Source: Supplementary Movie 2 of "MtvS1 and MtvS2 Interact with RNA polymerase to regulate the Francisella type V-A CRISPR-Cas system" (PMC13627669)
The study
The authors study how the bacterium Francisella novicida U112 controls its own two CRISPR-Cas defence systems, type II-B (nuclease Cas9) and type V-A (nuclease Cas12), using fluorescently tagged nucleases in live cells.

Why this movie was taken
It is one of a set comparing Cas12 signal in regions of different cell density in a microfluidic plate; this one is from the less densely populated regions. Cells are the parental strain (no regulator mutated) with Cas12 tagged at its chromosomal locus (cas12-mCherry2). They were loaded while growing exponentially, and fresh BHI medium flowed through for 8 h. Each frame merges phase contrast (grey, cells dark) with the RFP channel (magenta, Cas12-mCherry2), at the same contrast settings as the companion movies. Three example fields play one after another, numbered 1 to 3 at lower left; the printed clock runs 0 to 480 min for each, one image every 5 min. Field 13 x 13 µm; scale bar 1 µm; 7 frames per second.

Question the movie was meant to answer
Is there Cas12-mCherry2 signal in these cells, and if so when and where, as the population changes over 8 h?

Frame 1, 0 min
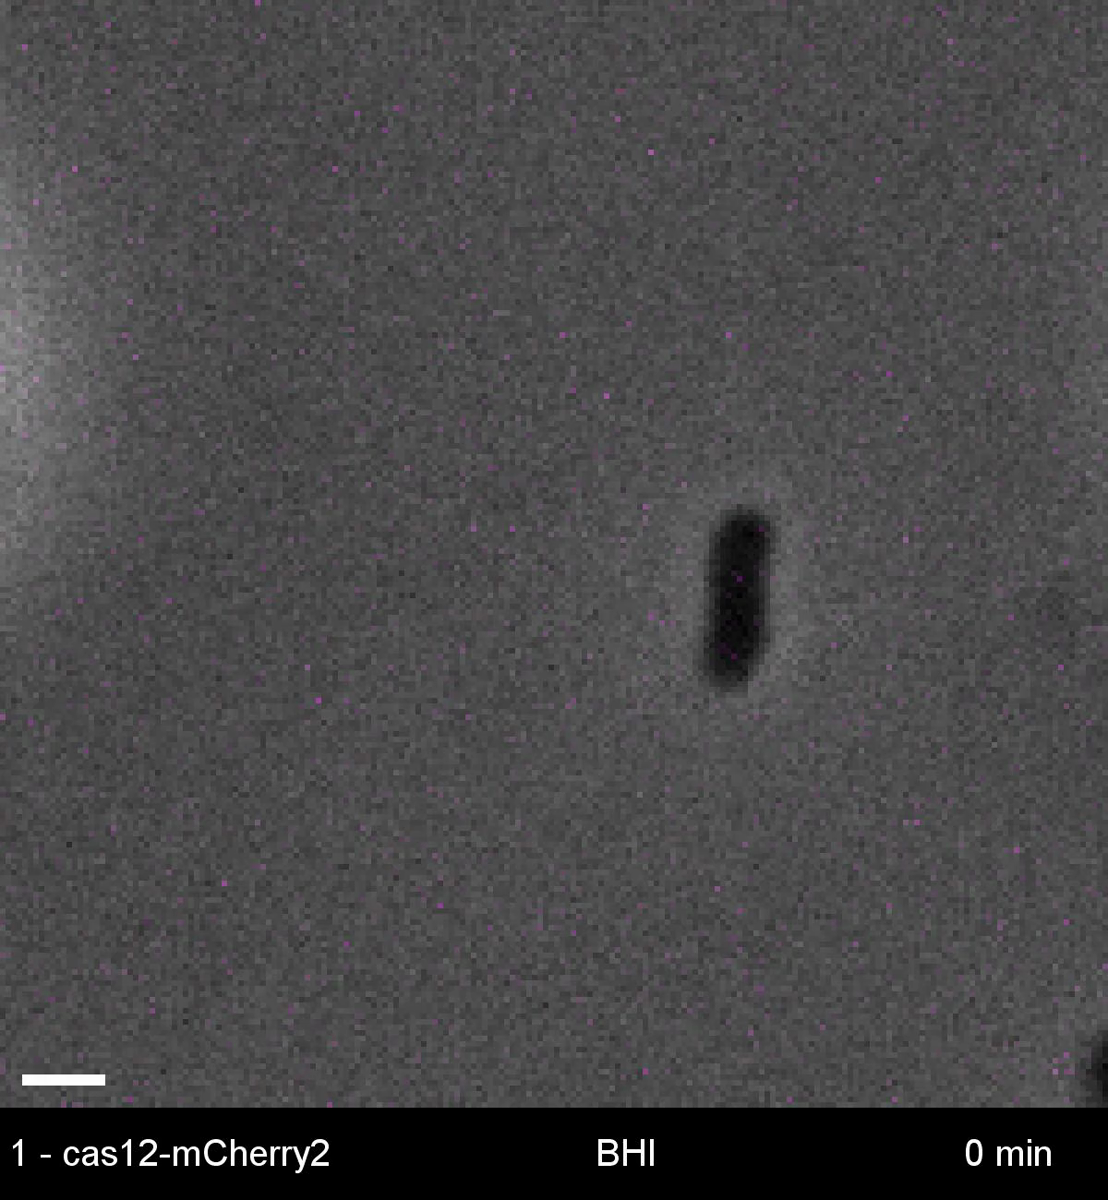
Francisella novicida is a small Gram-negative rod that carries two CRISPR-Cas systems, and here its Cas12 is tagged with mCherry2 at the native locus, so fluorescence reports how much nuclease the cell has accumulated under its own regulation. From other work, Cas12 of type V-A systems processes its own CRISPR RNAs, then uses them to recognise matching DNA beside a T-rich PAM and cuts it with a single RuvC domain. Keeping a nuclease stocked protects against phages and plasmids but costs resources and risks self-targeting, so cells may well tune its supply to growth state or crowding. The experiment asks whether unmutated cells make visible Cas12 in a sparse region under flowing fresh BHI, where nutrients should stay plentiful and secreted products should be washed away.

At the start, one rod about 2 µm long lies almost alone, with only the edge of a second cell at the field's corner. Its smooth, evenly dark body suggests an intact cell, though one frame cannot show growth. Cas12-mCherry2 is not detectable: the few specks over the cell resemble those over empty medium, so they are probably camera noise. Cas12 is therefore absent or below detection at this contrast, and a low basal level remains possible.

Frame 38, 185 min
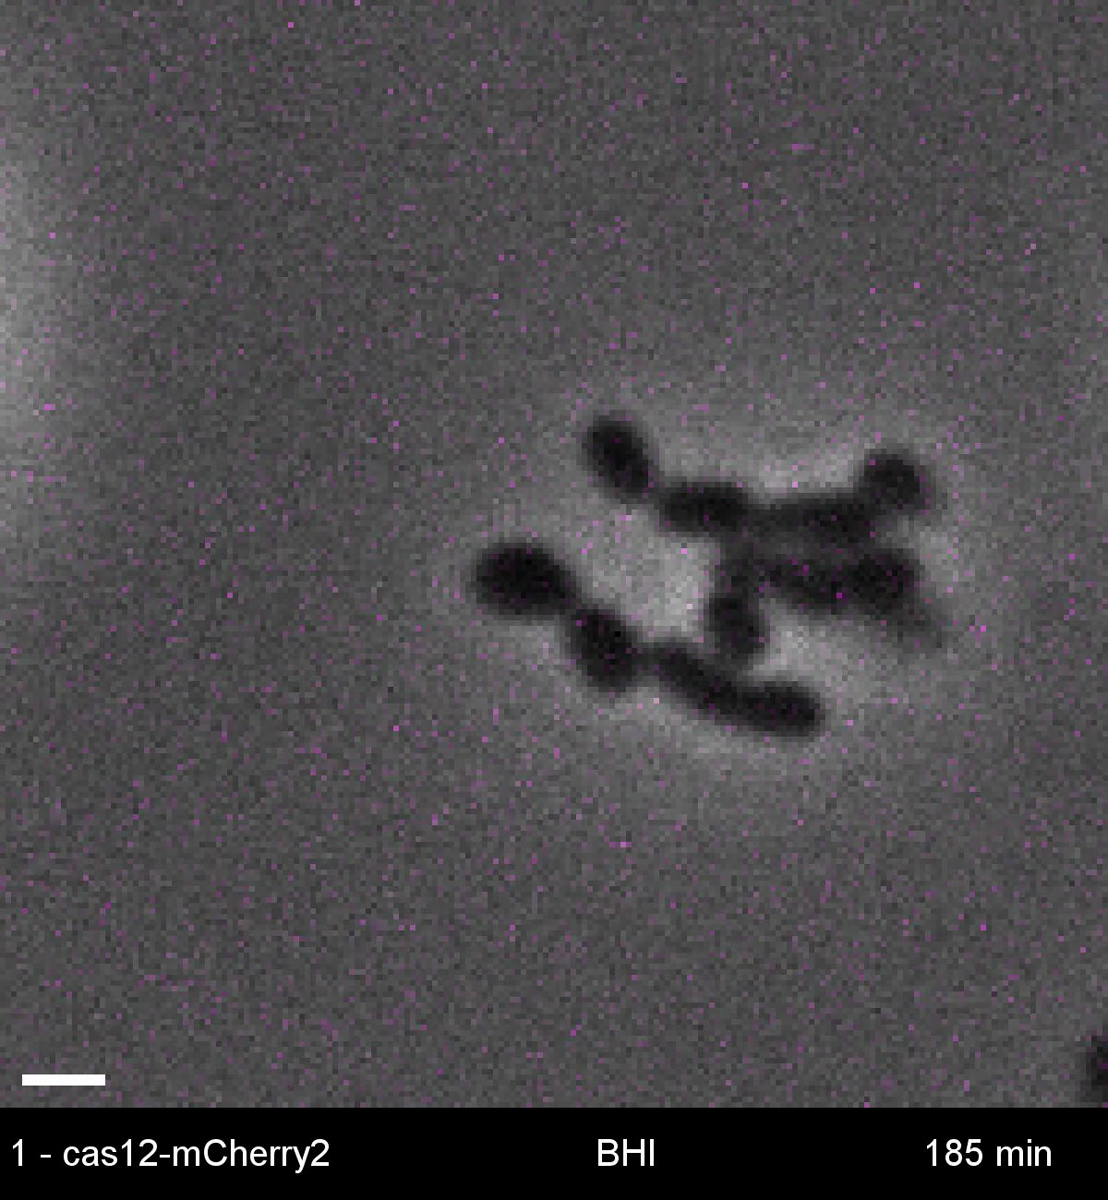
The founder cell is alive and dividing, and its descendants are building a microcolony in the flowing BHI without accumulating detectable Cas12. It had split into two rods by 30 min; these lengthened and produced four cells by 90 min, and the cluster now holds roughly ten, though overlap makes the count uncertain. That implies a doubling time near an hour, with divisions drifting out of step. Daughters hinge at their new poles and stay in contact, forming bent chains, perhaps held by incomplete separation or surface adhesion. Some cells look round or blurred, probably because crowding tilts them out of the focal plane.

Cas12-mCherry2 still shows no cell-shaped signal or focus: specks have become more common, but equally over empty medium, so this is background. About three doublings would dilute a stable protein roughly eightfold, so any Cas12 synthesis is too slow to build a visible pool during this growth. Local contact among these few cells has not raised it detectably either.

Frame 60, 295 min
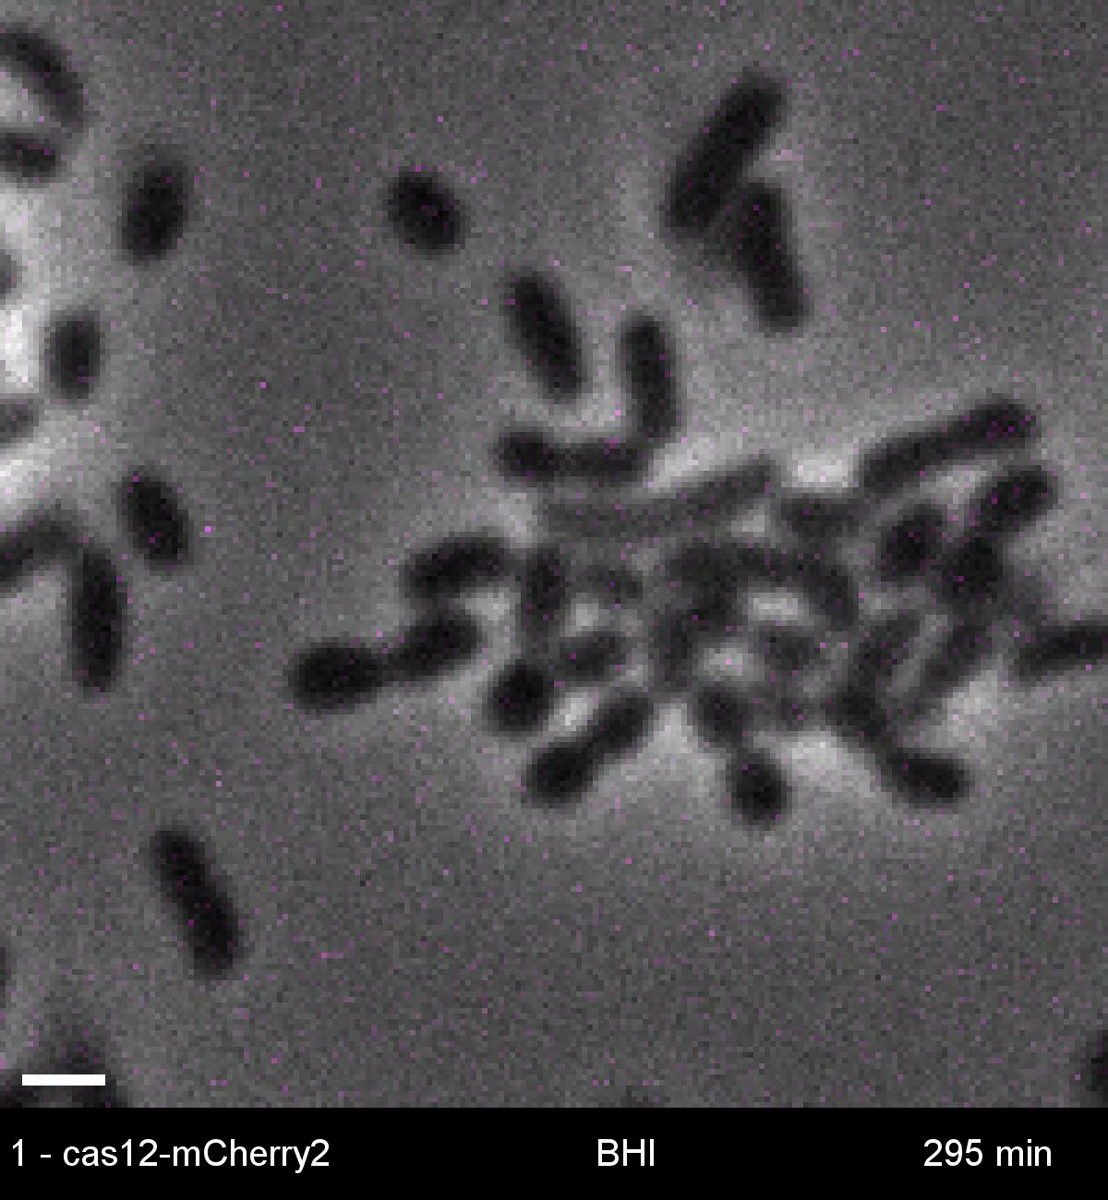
The microcolony keeps growing exponentially in the flowing BHI and is turning from bent chains into a compact patch. It roughly triples from about ten cells to about thirty in 110 min, a doubling time of about an hour, and rods that can be followed singly lengthen at the same pace, so nutrients do not yet seem limiting. As daughters elongate against their neighbours, they fill the gaps in the cluster, and rods along its rim point outward where space is free. Interior cells look paler, probably from phase optics in packed cells rather than lysis.

New cells also join from outside: one is present apart from the colony by 215 min and divides into two by 260 min, so it is viable. More separate rods appear from 270 min, both just above the founder colony and beside a neighbouring group. Francisella is considered non-motile, so flow probably carried them in.

Cas12-mCherry2 remains undetectable in founder descendants and newcomers alike, without cell-shaped signal or foci. Close packing of some thirty cells is thus not yet enough to raise Cas12 visibly, perhaps because flow removes secreted signals.

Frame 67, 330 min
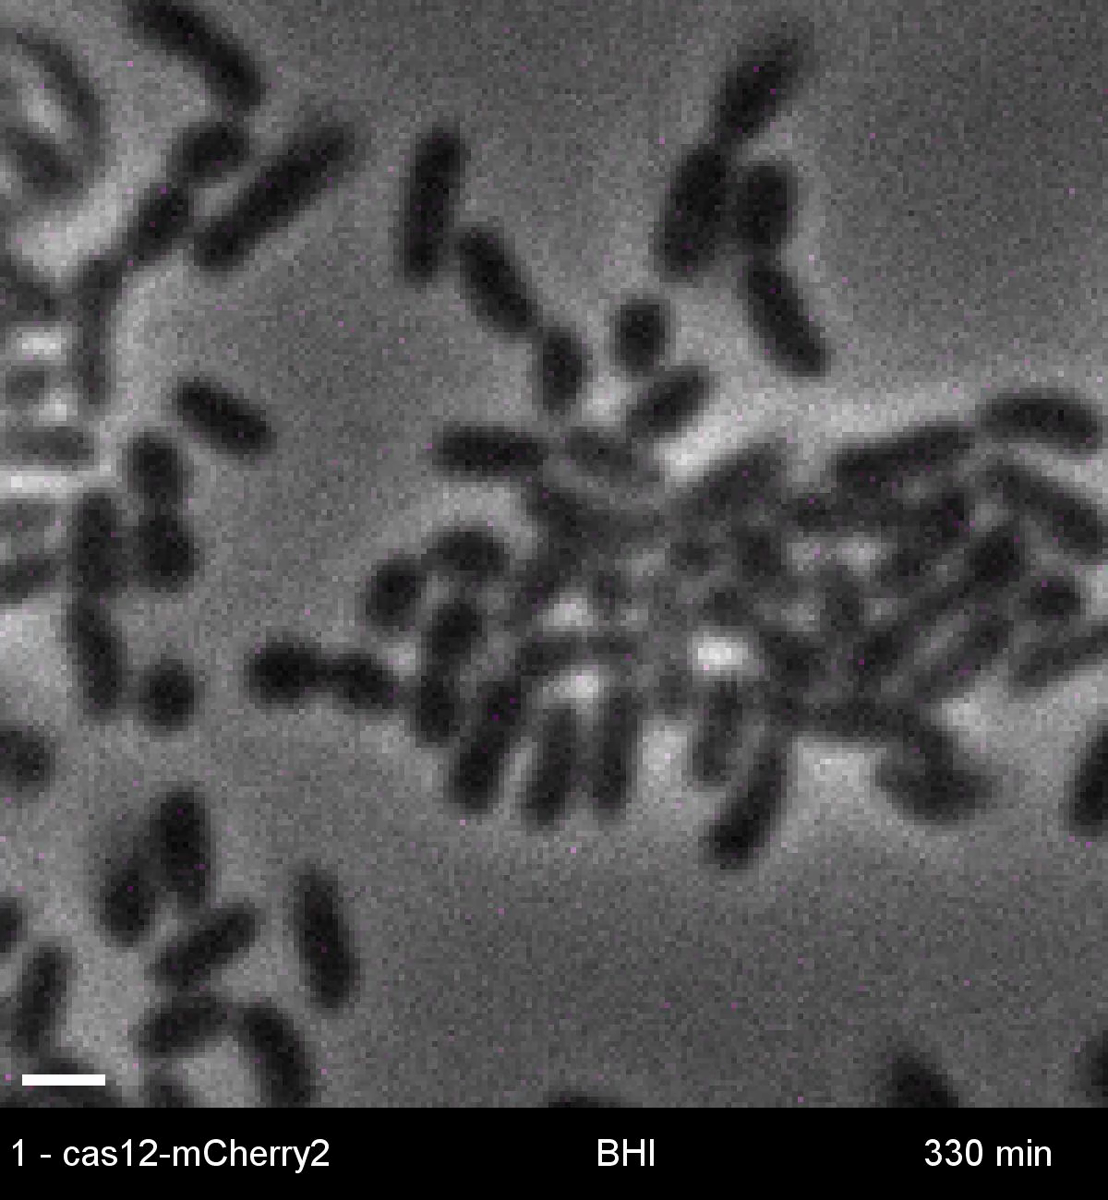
The cells are still in fast growth, and the once-isolated microcolonies are beginning to merge into a single population, yet none has built up visible Cas12. A short, detached rod lengthens from about 1.1 to 1.9 µm in 35 min, which corresponds to a doubling in about 45 min, and other separate rods lengthen at a similar or slightly faster pace; others constrict and divide, including one below the neighbouring group by 305 min. Growth is therefore at least as fast as earlier. Rods along the founder colony's lower rim now stand side by side, pointing outward, probably because growth within the cluster pushes them toward free space.

Single rods also appear within one 5-min step, at 310 and 325 min, too fast for growth in place. They have probably detached nearby and resettled, so local crowding now reflects both division and arrival.

Cas12-mCherry2 shows no cell-shaped signal or focus, even in the packed centre. The scattered specks drop abruptly between 300 and 310 min over cells and medium alike, which marks them as imaging background. The local density reached so far, under flowing medium, does not detectably raise Cas12.

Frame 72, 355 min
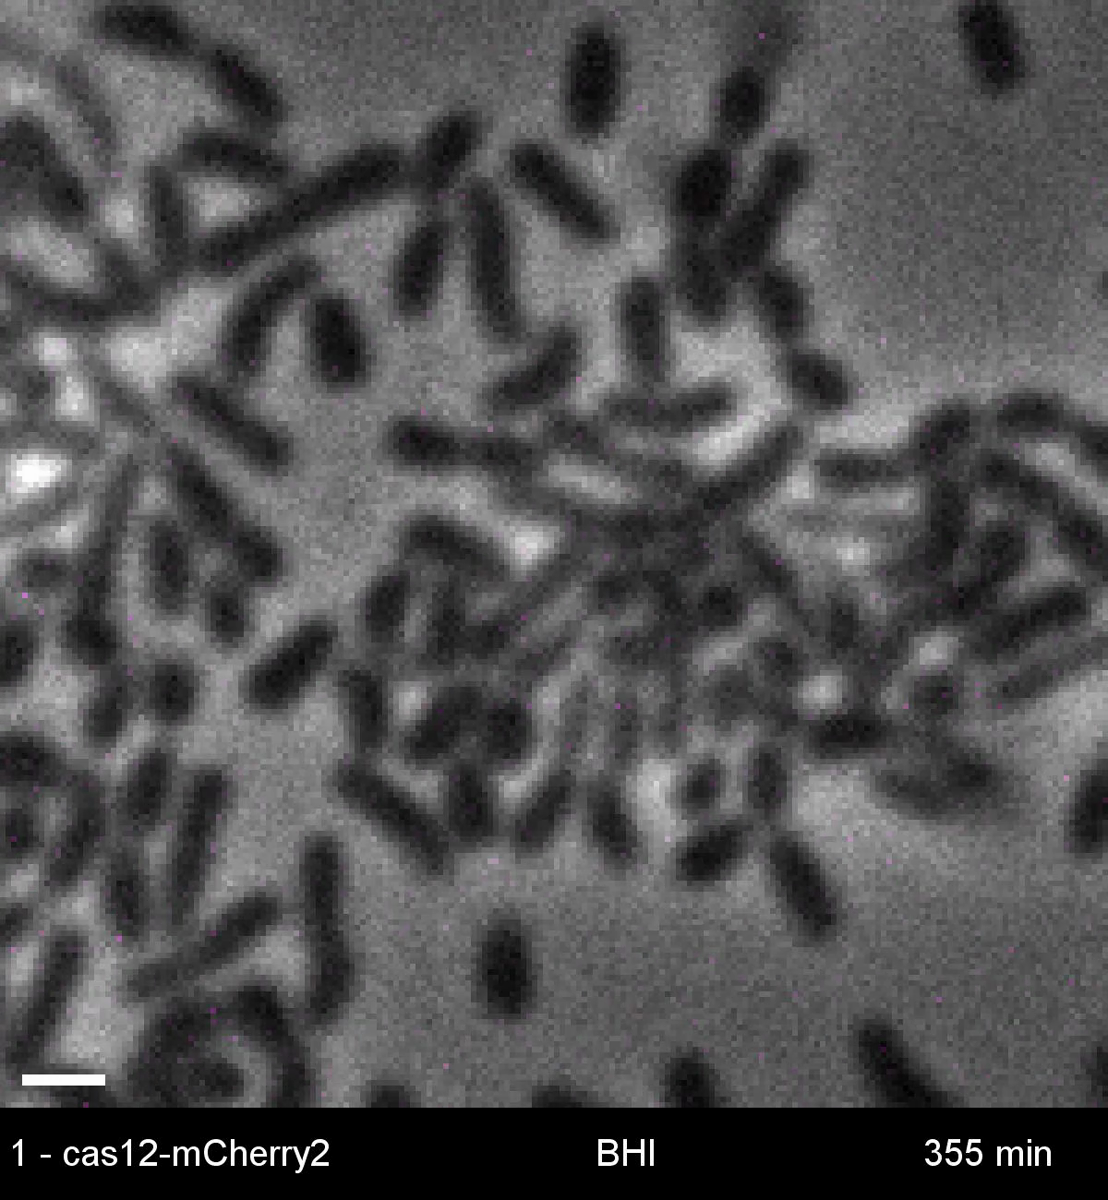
Cells settling from elsewhere now add to the population alongside division, and the gap between the two main colonies is closing, still without visible Cas12. Isolated rods turn up in bare areas in almost every 5-min step, more often than before. Most are short, as newly divided cells would be, and they stay put, so they have probably been shed by growing colonies nearby and attached here. The one above the founder colony, first seen at 335 min, then lengthens slightly, so arrivals go on growing.

Division continues: a rod near the upper edge pinches at 340 min and has become two by 345 min, while another beside the lower-left group lengthens from about 1.7 to 2.2 µm and narrows at its middle. Growth therefore has not visibly slowed. Inside the founder colony, rods blur and cross, suggesting that crowding tilts or stacks them.

Neither the packed interior nor the new arrivals show Cas12-mCherry2 above scattered background specks, so denser contact alone still does not raise it detectably.

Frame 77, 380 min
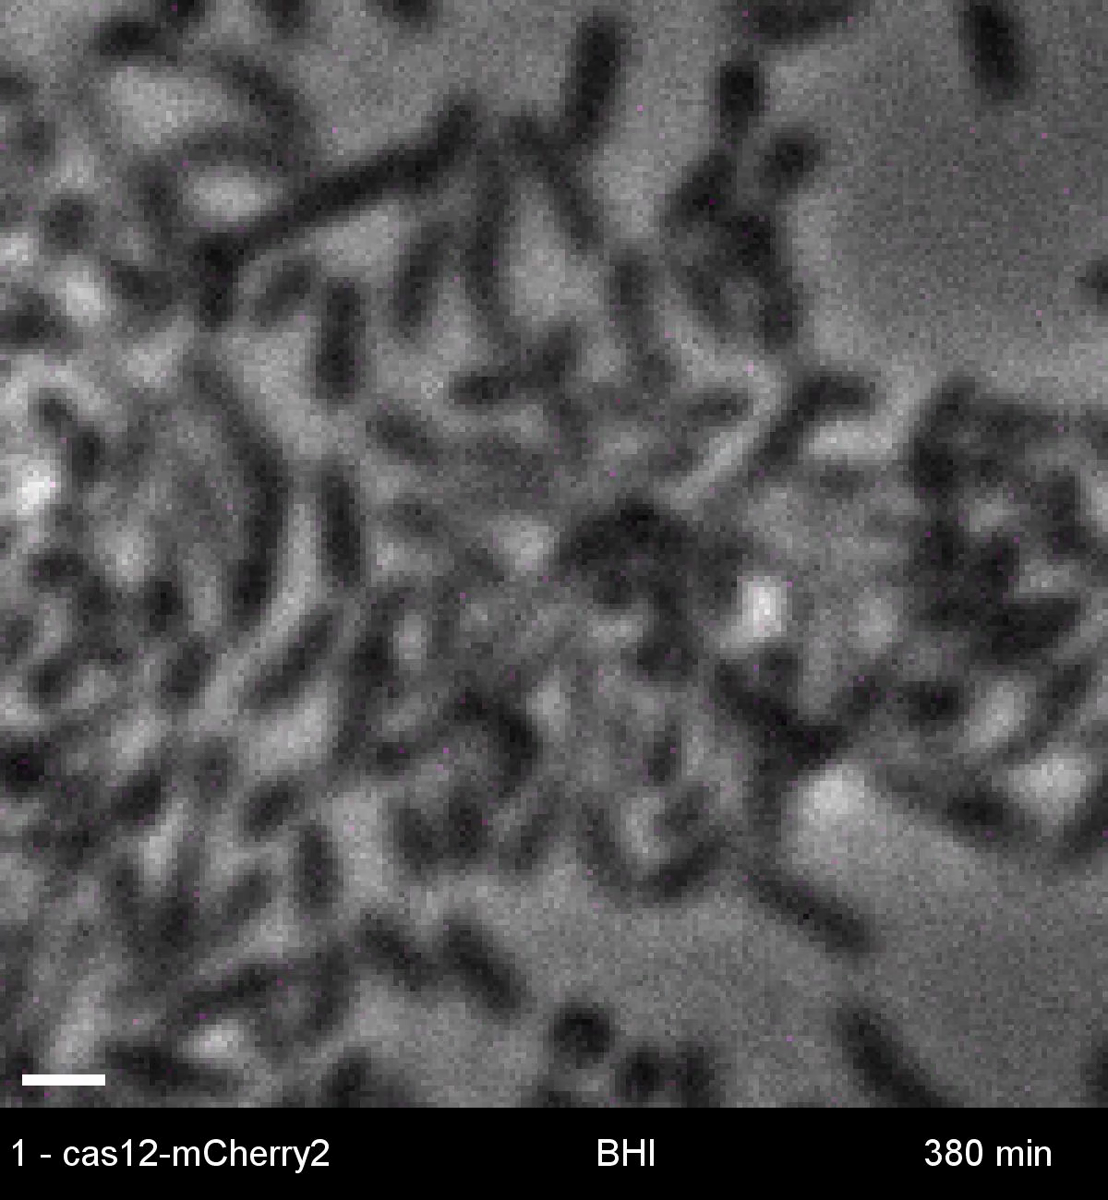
The population is now piling up and its growth is slowing: with the gaps between colonies nearly filled, rods probably have little room to spread and are pushed over one another. In the founder colony's centre, a dark arc of crossing cells develops from 360 min, and single rods become hard to trace. Overlap probably explains most of this paling and blurring rather than lysis, though slight defocus may add to it, as isolated rods also soften. In the neighbouring group, splayed rods give way to a long curved file by 370–375 min, as expected when crowded cells push and align one another.

Some growth continues at the founder colony's lower rim, where a rod lengthens from about 1.4 to 1.7 µm, but the rods that can be followed singly now lengthen at a pace that would double them in roughly two hours, against less than an hour before. Local crowding could slow them, but so could depletion or build-up of waste despite the flow. Arrivals also persist: a rod settles in the remaining gap at 365 min and stays, and a round cell below, probably attached end-on, does too.

Cas12-mCherry2 still forms no cell-shaped signal or foci, even where cells overlap and any weak fluorescence should add up. Crowding, layering and the first slowing of growth have therefore not yet detectably raised Cas12.

